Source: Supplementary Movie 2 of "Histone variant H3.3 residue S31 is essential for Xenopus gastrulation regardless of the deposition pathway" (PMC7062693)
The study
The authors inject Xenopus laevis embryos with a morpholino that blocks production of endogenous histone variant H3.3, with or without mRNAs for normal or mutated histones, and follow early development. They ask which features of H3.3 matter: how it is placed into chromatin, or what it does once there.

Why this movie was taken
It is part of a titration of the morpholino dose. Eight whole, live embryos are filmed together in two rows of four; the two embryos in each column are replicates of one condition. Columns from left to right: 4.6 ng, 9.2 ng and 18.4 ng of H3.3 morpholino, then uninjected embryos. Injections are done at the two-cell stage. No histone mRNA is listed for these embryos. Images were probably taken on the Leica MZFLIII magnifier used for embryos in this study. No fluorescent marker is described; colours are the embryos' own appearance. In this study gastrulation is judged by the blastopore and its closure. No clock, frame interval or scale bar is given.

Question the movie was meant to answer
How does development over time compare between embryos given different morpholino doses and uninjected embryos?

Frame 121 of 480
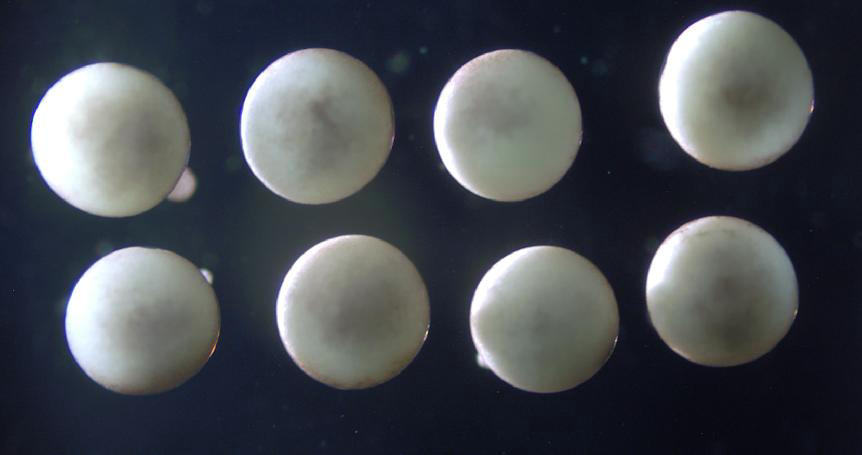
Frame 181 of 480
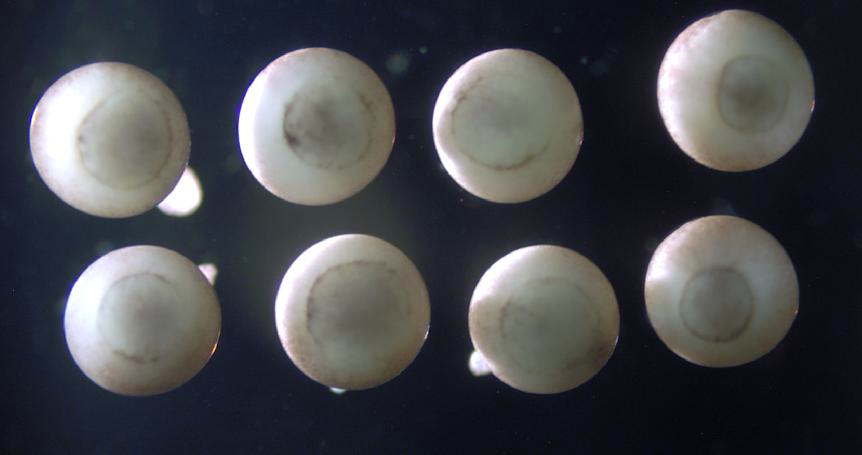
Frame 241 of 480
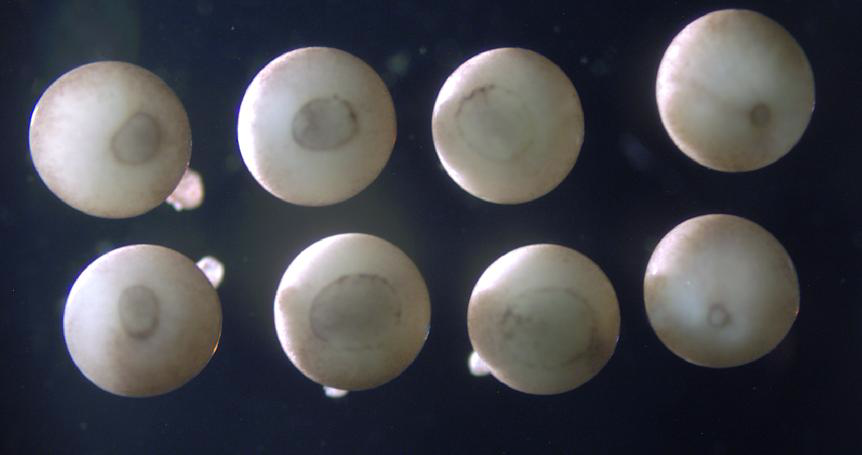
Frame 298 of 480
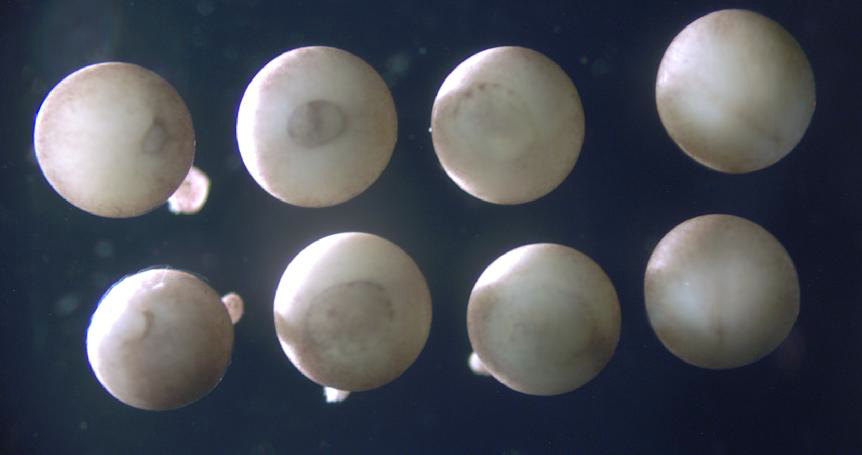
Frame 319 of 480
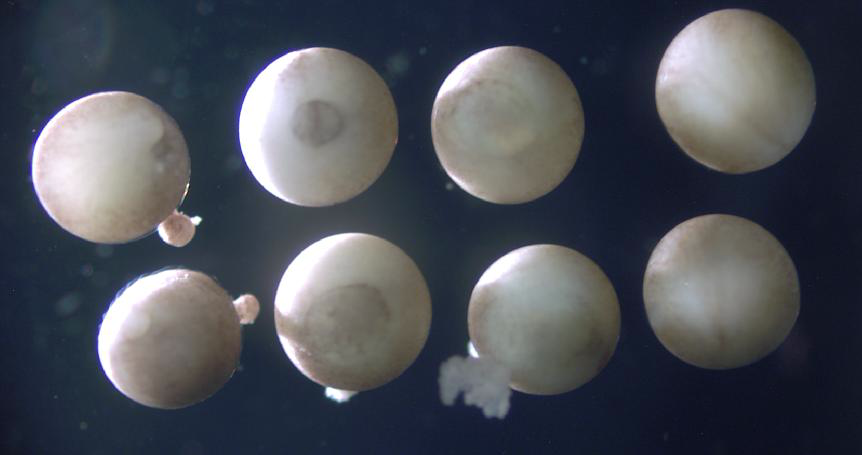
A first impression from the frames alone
The lag grows with time, so closure slows as well as starting slightly late. Frames: lips appear only slightly later in injected embryos, but the gap in plug size widens. At frame 241 the uninjected plugs are about 15% of embryo diameter, 30% at 4.6 ng, 38 and 53% at 9.2 ng, and 51 and 57% at 18.4 ng. The wider plugs then hardly advance before their bodies collapse. Inference: a progressively failing supply, such as H3.3 dilution with each division or loss of short-lived zygotic products, fits better than a fixed delay. Dose may determine how far closure gets before a common failure time, rather than only its speed.

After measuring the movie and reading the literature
More morpholino: frog blastopore slows, then stays open
Frog embryos given more of a reagent that blocks histone H3.3 begin gastrulation at about the normal time, but the ring of the blastopore then closes ever more slowly, and at the highest dose it stops while still about half the embryo's width (2 of 2 embryos).

The cause cannot be tested here. Nothing in these movies measures H3.3, and the two higher doses have neither rescue nor a control morpholino. What can be tested is how the blastopore, the ring of tissue that closes over the yolk during gastrulation, behaves.

The observation holds. At frame 240 the open plugs measured 13% of embryo diameter in both uninjected embryos, 28 and 30% at 4.6 ng, 35 and 52% at 9.2 ng, and 48 and 56% at 18.4 ng, after fitting each embryo. Lips appeared within about 25 frames of each other. Among the six injected embryos, plug size was not detectably ranked by dose at frame 180 (p 0.27), but it was at frame 280, as was speed over frames 210-240 (both p 0.022). A time shift fails in 6 of 6. Running closure 1.5-1.7 times slower fits 2 of 2 embryos at 4.6 ng and 0 of 4 above.

At 18.4 ng closure stopped in 2 of 2 embryos, near frames 240 and 215, long before their bodies failed. At 4.6 ng it stopped in 0 of 2. At 9.2 ng one lip stopped in both embryos while the other still crept inward. Thus in this movie dose affects when closure stops as well as how far it gets, which disfavours the reader's common closure-failure time. Against a simple dose rule, the only 4.6 ng embryo in Movie 1 stalled and reopened, so 1 of 3 at that dose stalled; the embryo also given H3.3 mRNA closed.

All six injected bodies later failed or lurched, between frames 280 and 334. The weak trend with dose (rho 0.60, p 0.27) is too uncertain to call the timing dependent or independent. 'Hardly advance' fails for one 9.2 ng plug, which narrowed again from frame 317; mechanical restraint may contribute.

A progressive shortage of H3.3-dependent products is the best inference. The target gene peaks at gastrulation, and H3.3 mRNA restores about 70-84% of embryos at stage 12, against about 8-11% with morpholino alone. Dilution at each division is untested. Toxicity remains a serious rival at high dose.

The paper already reports dose-graded arrest in words, citing Supplementary Fig. 1c, which I could not see. Figs 1, 2, 4 and 5 contain no time course. What remains new is modest: the shape of the slowing, and a stop at the highest dose that comes before the body fails.

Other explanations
1. Fixed delay: rejected in 6 of 6 (residual 3-18 deg).
2. Uniform slowing: fits 2 of 2 at 4.6 ng, 0 of 4 above; good description of the low dose.
3. Common closure-failure time: disfavoured (2 of 2 at 18.4 ng stop by about 240, 2 of 2 at 4.6 ng do not). A common body-failure time is only compatible: 280-334 in 6 of 6, dose rank p 0.27, too few to show independence.
4. Morpholino toxicity or off-target at high dose: not excluded, about 30% as a large contributor at 9.2-18.4 ng. Dose-sensitive mis-splicing by gastrula onset is documented (PMC5861998), and a referee asked for H3.3 protein in this titration. Rescue argues against it at the standard rescue dose only.
5. Mechanical restraint: about 15% as a contributor. 1 of 6 plugs resumed narrowing at its body event; shape change could mimic part of it.
6. Tilt: rejected as main cause; tilt in injected embryos was mostly below 20 deg over 180-240 and area was corrected. Asymmetric lip movement at 9.2 ng may include sideways drift of the plug.
7. H3.3 dilution at each division: compatible, untested.

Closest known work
Nearest opened: PMC7062693 (source). Same: dose-graded arrest of closure, stated in words. Left as new: the shape of slowing (not a delay; uniform slowing fits 4.6 ng only) and that the stop at 18.4 ng precedes body failure.
Szenker et al. 2012 Cell Reports: not found by search, not opened; known through the source and review file, H3.3 morpholino with gastrulation defects and TUNEL-positive cells.
PMC2733083 (opened): maternal apoptosis programme in Xenopus after varied insults, death at MBT to early gastrula; earlier stage, other insults.
PMC5861998 (opened): dose-sensitive morpholino side effects; rival for high doses.
PMC5896886 (opened): tissue forces and stall force in blastopore closure; no H3.3.
PMC9064293 (abstract only): convergent thickening drives closure; no H3.3.

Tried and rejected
Claims narrowed on checking: (a) that body failure is dose-independent, since six events give rho 0.60, p 0.27, and the earliest failure was at 4.6 ng; (b) that stall time scales across all doses, since in 2 of 2 embryos at 9.2 ng one lip kept advancing, the lower one's automatic stall frame was a seed wobble, and Movie 1's single 4.6 ng embryo stalled; (c) that early speed is already dose-ranked, since the angle at 180 is not (p 0.27).
Methods rejected: threshold segmentation merged neighbours, so the angles in a check were discarded. Propagated tracing without hand seeds matched 5 of 6 injected curves closely, gave the lower 9.2 ng plug about 3-5 deg smaller, and drifted in uninjected embryos after closure and in the upper 18.4 ng embryo after 270. Jittered seeds left the lower 9.2 ng rate uncertain (0.05±0.05 over 180-210, 0.11±0.06 over 210-240) and one 4.6 ng angle at 180 poor (40.9±4.6). Movie 1's mRNA-only embryo was poorly traced at 70-90. Late re-widening at 18.4 ng is not claimed for the upper embryo because its rim fades; in the lower one a lip does move outwards after 220.

